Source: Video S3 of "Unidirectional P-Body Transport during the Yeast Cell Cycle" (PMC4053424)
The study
The authors grow Saccharomyces cerevisiae as a monolayer in a microfluidic chamber, in low glucose (0.1%) so that p-bodies (cytoplasmic granules of RNA and protein) are visible while cells still divide, and follow the granules by time-lapse microscopy and automated tracking.

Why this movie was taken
It tests whether three proteins of a known RNA transport complex matter for p-body behaviour. According to the caption it has three parts, each a haploid deletion strain: Part I myo4Δ (a myosin), Part II she3Δ (an adapter), Part III she2Δ (an RNA-binding protein). Title cards separate the parts; the first usable frame is the Part II card, so whether Part I is in the usable frames is unsure. Edc3-GFP, a p-body component, is the fluorescent marker; p-bodies are bright spots, shown in grey in the last frame. Images were taken every 60 s, for 161, 217 and 253 min respectively. No clock or scale bar is seen in the two frames checked.

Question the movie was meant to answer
Where are p-bodies, and how do they move over time, in cells lacking each of these proteins?

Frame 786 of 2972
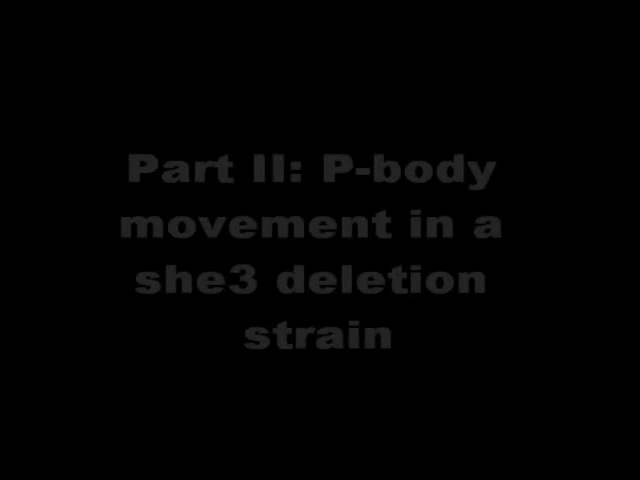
The system is a dividing budding yeast cell and its p-bodies, cytoplasmic granules where untranslated mRNA gathers with decapping and repression proteins. Edc3, tagged here with GFP, is a scaffold that helps hold these granules together. In other work, falling glucose slows translation initiation and releases mRNA into p-bodies; at 0.1% glucose the cells should hold visible granules while still budding.

Yeast also moves selected mRNAs, such as ASH1, into the bud. She2 binds the RNA, She3 links it to Myo4, and Myo4, a type V myosin, walks along actin cables that run from mother to bud. The experiment asks whether p-bodies depend on the same machinery. If they do, cells without She3 should lose directed p-body travel toward the bud, leaving mostly random, confined motion and perhaps granules kept in the mother. If p-bodies move by diffusion or another motor, losing She3 should change little. She3 also helps Myo4 carry cortical ER into buds, so any defect could be partly indirect.

This frame shows only the title card for the she3 deletion strain. No cell or Edc3-GFP granule is visible, so the state of the p-bodies is still unknown.

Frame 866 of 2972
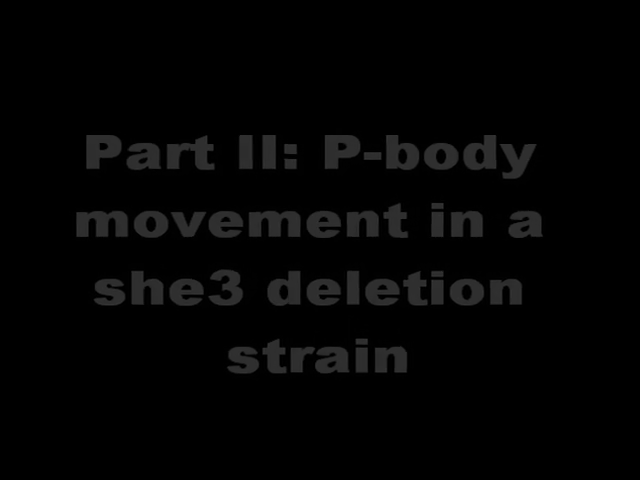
The she3Δ cells and their p-bodies are still out of view: this whole stretch is the title card fading in and out, so no biological time has passed and nothing yet bears on whether p-bodies need She3.

When cells appear, the most telling place will be the bud neck. With one image per minute, single motor runs cannot be resolved. In other work, Myo4-driven RNA particles move at a few tenths of a micrometre per second or faster, enough to cross from mother to bud between two images. Transport would therefore have to be inferred from where Edc3-GFP granules sit over many minutes: granules that repeatedly gather at the neck or enter the bud would argue for a She3-independent route, while granules that wander in the mother would fit a need for She3. A granule appearing in a bud could also have assembled there, so continuity across the neck matters.

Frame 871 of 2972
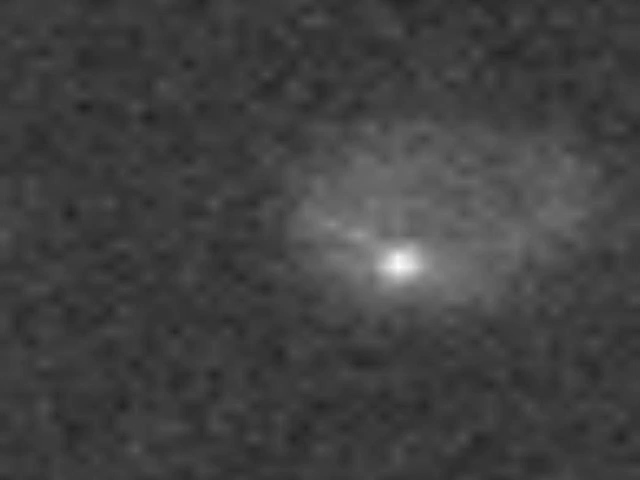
The she3Δ cell has assembled a p-body, so this cell can form one without She3. Most of the visible Edc3-GFP signal is concentrated in a single bright granule near one side of the cell, while a dim haze of Edc3-GFP fills the rest and roughly marks out the cytoplasm. This split between granule and soluble pool is what 0.1% glucose should give: translation is slowed enough for untranslated mRNA and decapping proteins to condense. In other work, Edc3's self-association and binding to partners such as Dcp2 promote this condensation, a step separate from transport by She2, She3 and Myo4.

Two much fainter spots lie beside the granule and could be smaller p-bodies, but they barely exceed the noise. The granule may sit to one side because a vacuole, not visible here, occupies much of the cell. No bud neck can be identified and the granule has not yet visibly moved, so its transport remains untested.

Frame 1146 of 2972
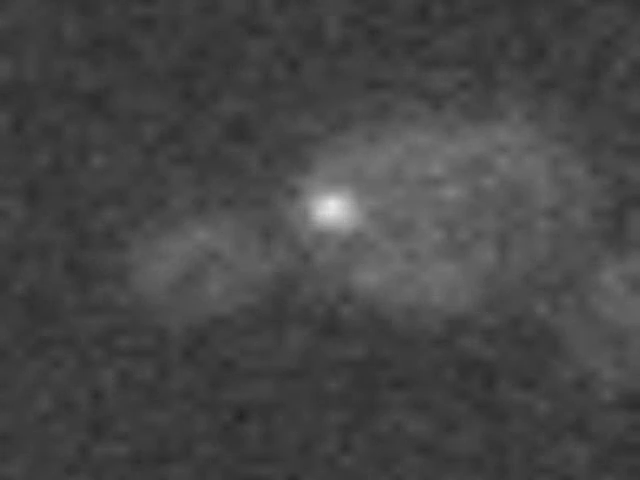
The she3Δ cell is budding, and its p-body lingers at the bud-facing pole while the bud emerges but is not seen to enter it. A small lobe of soluble Edc3-GFP appears beside that pole about 20 minutes in and grows through the remaining 40 or so. Because it brightens in place next to the cell, it is almost certainly this cell's bud, so growth and cytoplasmic filling continue without She3. The bud still holds no clear granule.

The granule wanders along the cell's side at first, then spends most of about 25 minutes near the emerging bud: it is there in 15 of 22 sampled images, with one excursion to the side cortex, although this area is only about 15% of the cell. It then roams deeper in the mother and is now back near the pole. So a granule can reach and linger at the bud site without She3, by chance, by a loose tether or by another motor. Reaching the pole without crossing is what loss of Myo4-She3 transport predicts, but one bud cannot prove it.

A second faint spot appears briefly inside the mother while the main one is at the pole, so this may not be a single granule. Its dimming and recovery could be drift out of focus or partial disassembly.

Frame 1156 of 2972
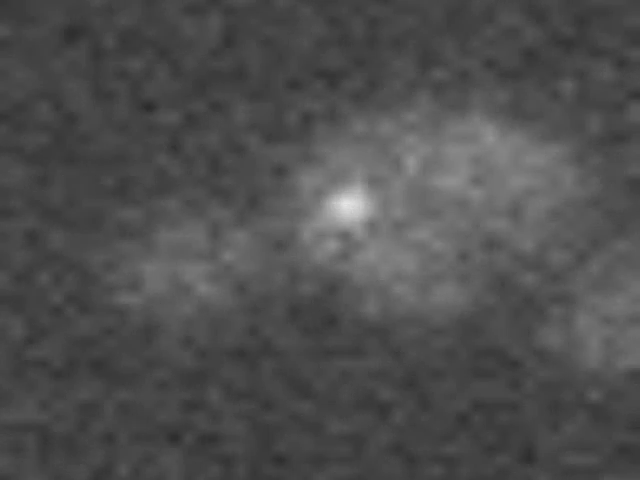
The she3Δ mother keeps its p-body near the bud-facing pole, and the granule jitters there without crossing into the bud. It stays put at first, then steps back into the mother by less than its own width. At a little over four movie frames per image, this covers only two or three minutes.

A freely diffusing granule could easily wander farther in that time, so it is probably held loosely, perhaps by crowding between the cortex and a vacuole or nucleus not visible here, or by a weak tether. Staying near the pole therefore does not require Myo4-She3 transport, although so short a pause cannot exclude another tether or motor.

The probable bud still contains only diffuse Edc3-GFP and no clear granule. The p-body looks slightly dimmer and less sharp, but noise rises across the field too, so this is not good evidence of disassembly.

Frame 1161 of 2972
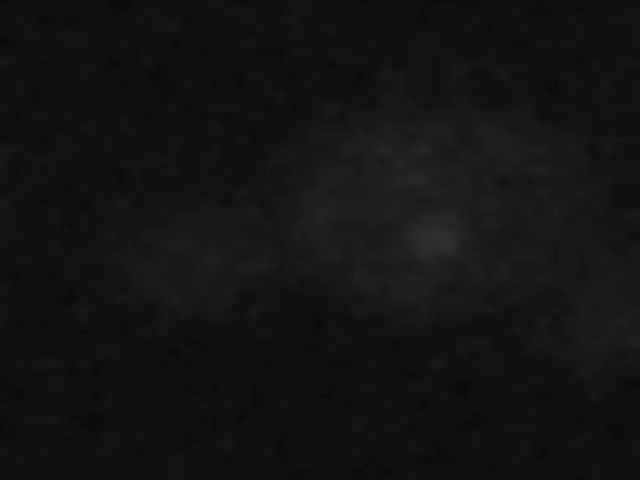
The she3Δ mother's p-body leaves the bud-facing pole and now lies deeper in the mother, so whatever held it there was loose and easily escaped. The granule shifts by about two of its own widths, roughly a third of the mother's length, and then stays put. No bright granule remains at the old site, which suggests a move, although loss of one granule and focus on another cannot be excluded.

If the jump took about one minute and the mother is a typical 4–5 µm long, a diffusion coefficient near 0.01 µm²/s would be enough, so no motor is required. The direction, away from the bud, again fits confined wandering rather than bud-directed transport, though a single step cannot reveal the mechanism.

The probable bud still shows no clear granule. Cell and background darken together, so this is an exposure change or fade rather than p-body disassembly.

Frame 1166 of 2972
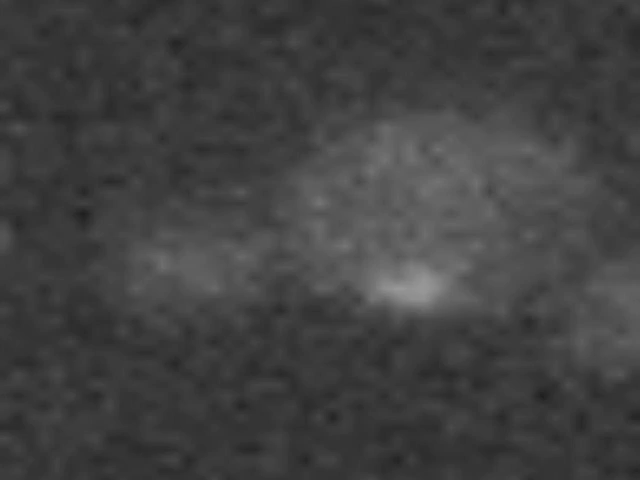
The she3Δ mother's p-body moves again, this time to the cell's side cortex, so it is still wandering within the mother rather than heading for the bud. It shifts about one granule width, roughly a fifth of the mother's length, in a single step and then stays there. If that step took one minute in a typical 4–5 µm mother, diffusion at under 0.01 µm²/s would suffice, with no motor needed. The step brings it only slightly nearer the probable bud, which still holds diffuse Edc3-GFP and no clear granule.

The p-body now looks stretched along the cell edge. It may have moved during the exposure, been squeezed between cortex and an unseen vacuole, or come to lie beside a second small granule; this image cannot separate these.

Cell and background brighten together, supporting the earlier view that the dimming was not p-body disassembly. The brighter granule is therefore not evidence of growth.

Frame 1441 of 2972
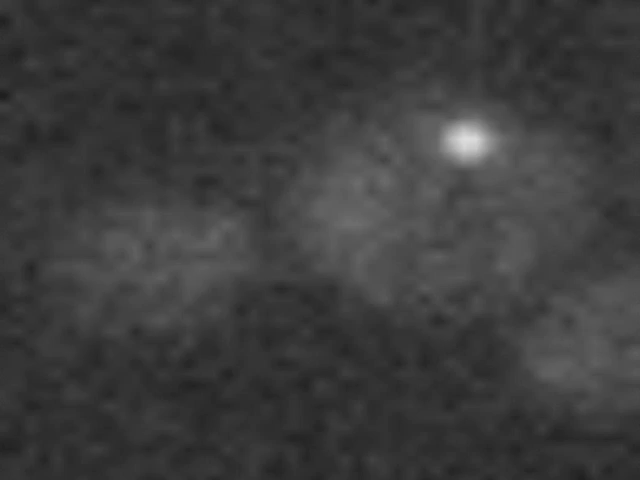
The she3Δ mother keeps its p-body for about 64 minutes while the bud roughly doubles in projected area and still acquires no clear granule. The Edc3-GFP granule roams almost the whole mother and goes back and forth several times: along the side cortex and out to the far end, to the bud-facing pole, out to the far end again, back to the pole, across to the far side, and along the opposite cortex to the bud-facing side before retreating. It thus comes near the bud three times. The second visit is the closest and longest, about twelve minutes, beginning at the very tip of the mother beside the neck. It leaves every time, which strengthens the case for undirected wandering. Missing Myo4-She3 transport would explain this, though a narrow neck could also keep a large, diffusing granule out.

Soluble Edc3-GFP fills the growing bud, so growth and protein supply continue; what the bud lacks is a visible granule.

The p-body blurs and dims at the far side, with a second faint spot nearby, then looks compact and bright again. Movement in depth is likelier than disassembly, but a second granule is possible. Because the haze and background darken when the granule is brightest, the dimming I called exposure or fade may be display rescaling.

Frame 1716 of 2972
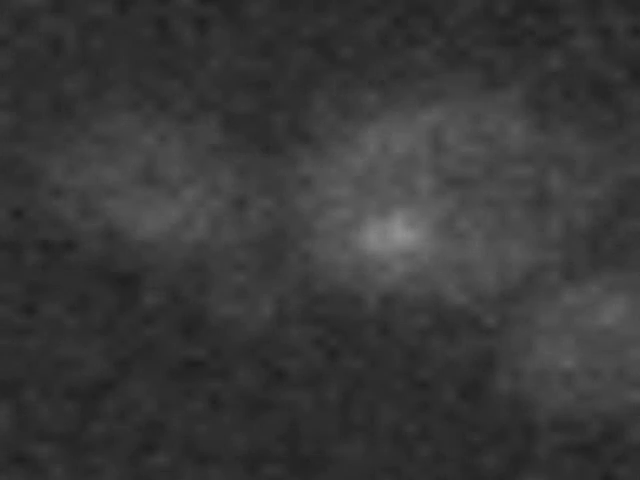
The she3Δ mother now holds at least two p-bodies, and neither visibly enters the bud over about 64 minutes. The brighter granule slides along one side cortex, next appears at the opposite side, makes a brief visit to the bud-facing pole, and then shifts between that cortex and the interior, without steady progress toward the bud. A fainter granule is clear for about ten minutes toward the other side while the bright one sits near the side cortex. Some jumps I assigned to one p-body could therefore involve two.

The probable daughter keeps her diffuse Edc3-GFP and a dark gap from the mother, and has stopped growing. From about halfway through she swings gradually around the mother's end, so the pair has probably divided, though a flexible neck could allow this. Near the end she briefly shows a weak spot that could be a small p-body of her own, though no granule was seen to cross. A faint new lobe of Edc3-GFP also begins to appear between her and the mother's daughter-facing end. It is probably the next bud, which would fit division having finished.

The mother's remaining spot ends dim and broad, closer to her daughter-facing pole; defocus, partial disassembly or the fainter granule could explain it.

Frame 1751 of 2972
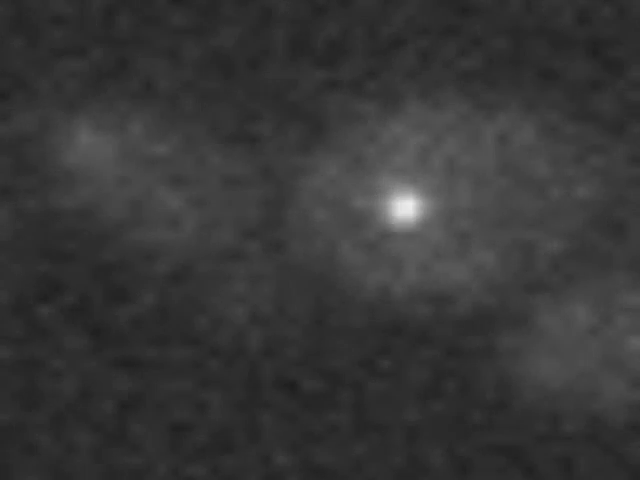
The she3Δ mother has a compact, bright p-body again within about eight minutes, so the dim, broad spot was most likely a granule lying above or below focus rather than one falling apart. The Edc3-GFP signal first spreads into an arc, then into two unequal lobes, and its peak more than doubles abruptly, probably within about one image. An arc fits a defocused granule. Fusion of two small p-bodies could also explain the two lobes becoming one, but rapid regrowth from soluble Edc3 is less likely.

Once sharp, the p-body drifts from the side of the mother toward her middle in steps below or near its own width. It stays about as far from the probable daughter as before, so this still looks like confined wandering.

The faint lobe between daughter and mother is now distinct. It is probably a new bud filling with soluble Edc3-GFP, and it holds no granule.

The daughter again shows a faint concentration of Edc3-GFP, toward her far end. If it is a small p-body, the daughter is not granule-free. No granule was seen crossing from the mother, so local assembly or movement into focus is likelier than transport.

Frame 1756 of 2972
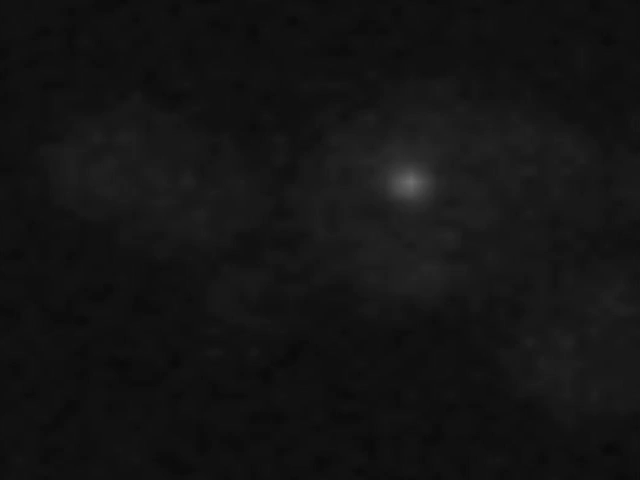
The she3Δ mother's p-body takes another small step, by less than its own width and roughly a tenth of the mother's length. It shifts sideways toward one flank and comes no closer to the probable daughter. If the step took about one minute in a 4–5 µm cell, an apparent diffusion coefficient near 0.001 µm²/s would cover it. That is slow even against the earlier jumps, so the granule is probably crowded or loosely held for now, with no sign of a motor run.

The Edc3-GFP granule, both cells and the background all darken together, so this is a fade or display change, not p-body disassembly. The granule also looks a little broader, which a slight shift in depth would explain.

The faint concentration I noted at the daughter's far end is no longer distinct from her haze of soluble Edc3-GFP. This weakens the idea of a small p-body there, although the darker image could hide one.

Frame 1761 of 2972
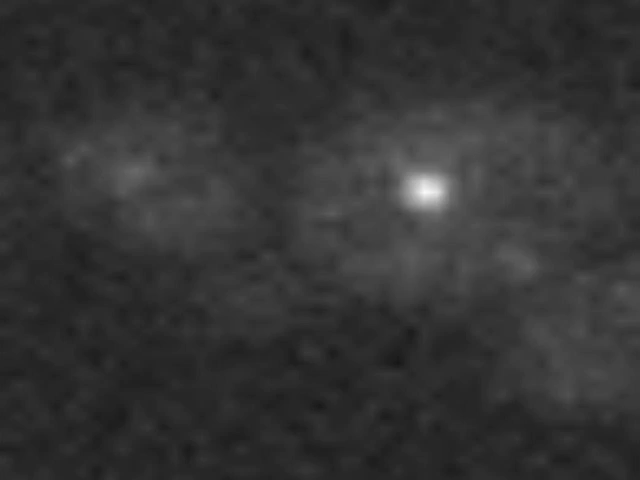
The she3Δ mother still holds her p-body loosely in place. It moves by less than half its own width, slightly away from the probable daughter, with no sign of bud-directed travel. If this took one minute in a 4–5 µm mother, an apparent diffusion coefficient of only about 0.0003 µm²/s would cover it, so the granule is probably caged by crowded cytoplasm or organelles between its larger jumps. A small shift of the whole cell could also contribute.

The granule is compact and bright again, and both cells and the background brighten with it. This supports a fade between images rather than p-body loss and regrowth.

A faint Edc3-GFP patch near the mother's opposite flank could be her second p-body out of focus, though it barely exceeds the haze. The daughter again shows a weak concentration, now nearer her middle, so my last note discounted it too strongly: the fade may have hidden it. Nothing crossed from the mother, so a small p-body there, if real, more likely formed locally or came into focus.

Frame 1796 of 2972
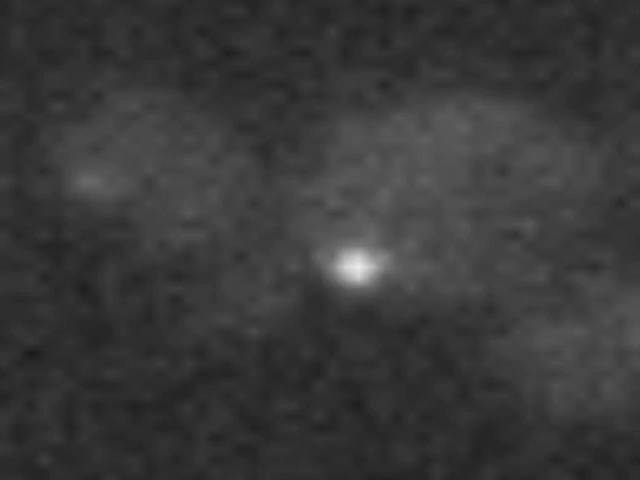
The she3Δ mother's p-body drifts from her middle toward one flank over about eight minutes. It shuttles back and forth there, then jumps to the cortex near her daughter-facing end, right beside the faint lobe that is probably her next bud. That last shift is more than two granule widths, over a quarter of the mother's length. If it took one minute in a 4–5 µm cell, an apparent diffusion coefficient near 0.01 µm²/s would cover it, so the move needs no motor. Small steps before a larger one fit a granule that rattles in crowded cytoplasm and then slips free, although one jump cannot exclude another motor. The new lobe continues to fill with soluble Edc3-GFP but holds no granule of its own.

The daughter now probably holds a small p-body of her own. A faint Edc3-GFP spot recurs at her far edge, nearer her middle, and back near that edge, too repeatedly for noise, and its absences fit movement in depth. She3 is not needed for her to have one, whether it assembled locally or entered unseen.

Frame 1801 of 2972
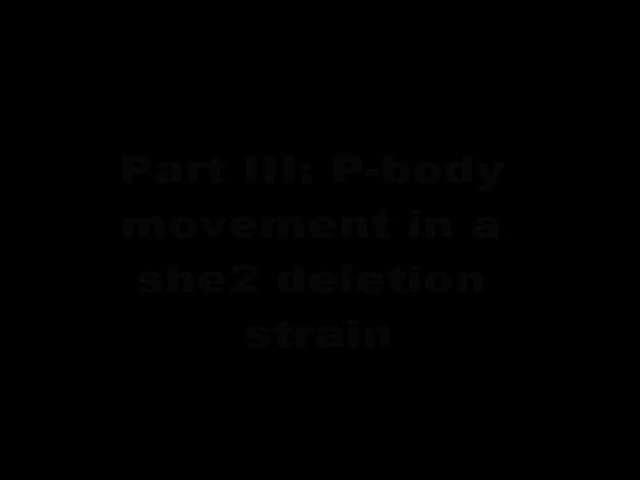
The she3Δ recording ends here with the mother's p-body at the cortex near her daughter-facing end, beside a probable new bud, and no crossing seen. The title card now introduces she2Δ cells, with none yet in view.

In this she3Δ pair, p-bodies formed and persisted without She3, and the bright granule wandered the mother without sustained bud-directed travel. It lingered at the pole as the first bud emerged and left again. In the study's wild-type diploid movie, by contrast, a granule waits about twelve minutes at a bud site, enters the small bud and is still there over an hour later. The difference fits a need for She3 in entering or staying in the bud, but one pair of each cannot prove it.

The she2 deletion asks something narrower. In other work, Myo4 and She3 can still carry cortical ER into buds without She2, so an effect here would point more to RNA-linked transport than to an ER defect. If She2-bound RNA links p-bodies to the motor, granules should wander as in she3Δ. If p-bodies attach to She3 or Myo4 another way, bud-directed movement should survive.

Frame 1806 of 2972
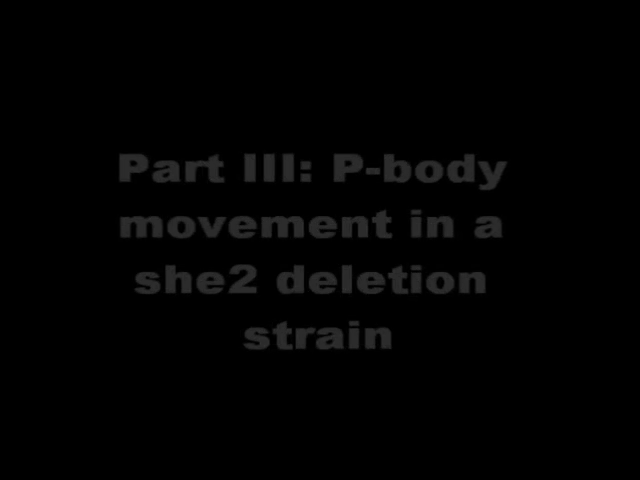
The she2Δ cells and their p-bodies are not yet in view; only the title card has brightened, so no biological time has passed and nothing here bears on whether p-bodies need She2.

These cells should still have She3 and Myo4, so the motor and its adapter remain but lack their usual RNA-binding partner. In other work, She2 binds localized transcripts such as ASH1 and strengthens She3's hold on them. Formation of Edc3-GFP granules should not depend on that link, so I would expect p-bodies to form as they did in she3Δ. The informative comparison will be whether a granule makes repeated, lasting approaches to the bud neck and passes through it, or leaves the neck again as the she3Δ granule did. A spot that simply appears in the bud would not settle this, since it could have assembled there.

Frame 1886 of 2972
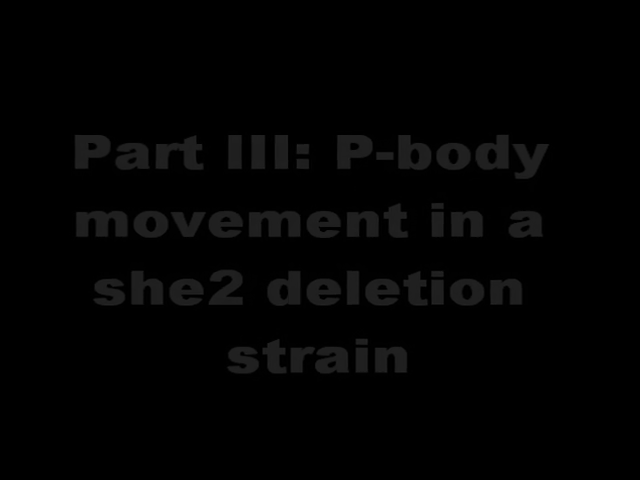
The she2Δ cells and their p-bodies remain out of view while the title card brightens and fades, so no biological time has passed and the role of She2 is still untested.

The coming part covers 253 minutes, which over the remaining frames works out at a little over four frames per image, much as in the she3Δ part. That is probably long enough at 0.1% glucose to follow at least one bud from emergence to separation, so a granule would have ample time to reach the neck by chance. A single visit would therefore say little; how long the Edc3-GFP granule stays there, and whether it follows the bud as the bud grows, would say more. If it lingers there more than the she3Δ granule did, that would hint at a link to Myo4-She3 that bypasses She2, although one cell per strain could differ by chance.

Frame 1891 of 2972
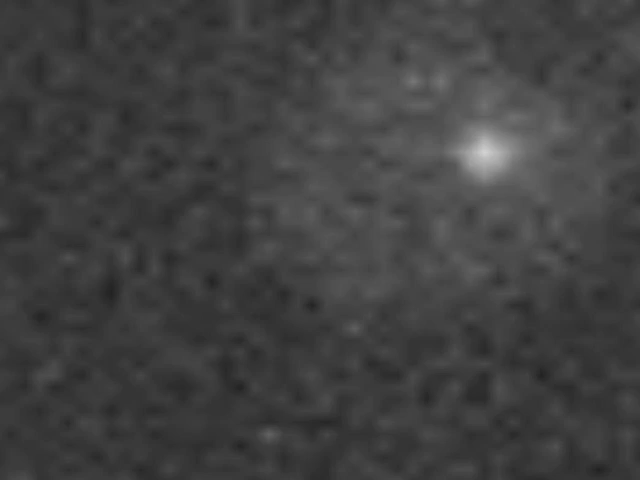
The she2Δ cell has assembled a p-body, so this cell can form one without She2, as I expected if granule formation and RNA transport are separate steps. Edc3-GFP is concentrated in one compact, bright granule, while a weak haze of soluble Edc3-GFP only roughly suggests the cytoplasm around it. Other mRNA-binding and decapping proteins are probably enough to condense untranslated mRNA here, with She2 needed, if at all, only to connect certain transcripts to She3 and Myo4.

The granule seems to lie off-centre, toward one side of the haze, perhaps displaced by an unseen vacuole, but the cell edge is too faint to say whether it is at the cortex. Two much weaker spots nearby barely exceed the noise and cannot be called p-bodies. No bud or neck can be identified and the granule has not yet visibly moved, so whether She2 matters for its transport remains open.

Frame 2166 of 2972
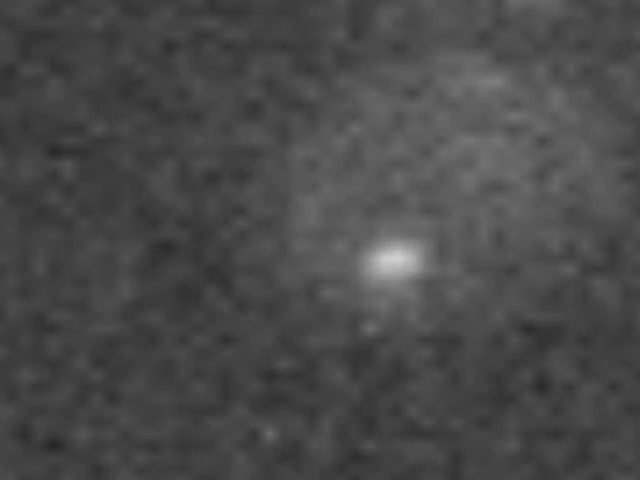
The she2Δ cell keeps a p-body for what is probably about 65 minutes, and the granule roams almost the whole cell without settling at any one place. The Edc3-GFP granule moves from one side to the middle, out to the opposite cortex, back across to the first side, and ends at the cortex on another flank. Its off-centre start was therefore not a fixed position.

The longest traverse covers about two thirds of the cell, probably within 10 minutes. In a 4–5 µm cell, an apparent diffusion coefficient of about 0.004 µm²/s would cover it, so crowded diffusion or cytoplasmic stirring is enough. Directed runs between these views remain possible.

The granule broadens and dims at one cortex, then a compact one is seen elsewhere. Movement in depth is likelier than disassembly and regrowth, but two granules could alternate. Soluble Edc3-GFP outlines the cell, with no clear bud, so this shows mobility without She2 but does not yet test bud-directed transport.

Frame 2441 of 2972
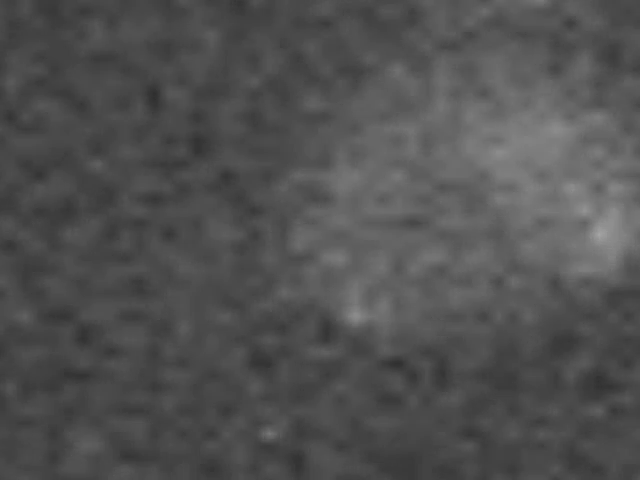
The she2Δ cell carries several p-bodies, and over what is probably about 65 minutes the brightest shifts gradually around the cell periphery. Bright Edc3-GFP lingers along one flank for roughly half an hour, then turns up progressively nearer the far end. If this is one granule, it covers about two thirds of the cell in under an hour. In a 4–5 µm cell that averages near 1 nm/s, hundreds of times slower than Myo4 runs in other work, so confined diffusion along the cortex, perhaps around an unseen vacuole, would suffice. Brief motor steps could still be missed.

Fainter granules appear at the opposite cortex, at two other sites, and then mid-cell. My account of one roaming granule was therefore too simple, since p-bodies could have swapped places between views.

Only two weak spots remain at the end, near opposite ends of the cell. The bright granule may have left focus or partly disassembled. No distinct bud is visible, so bud-directed transport without She2 is still untested.

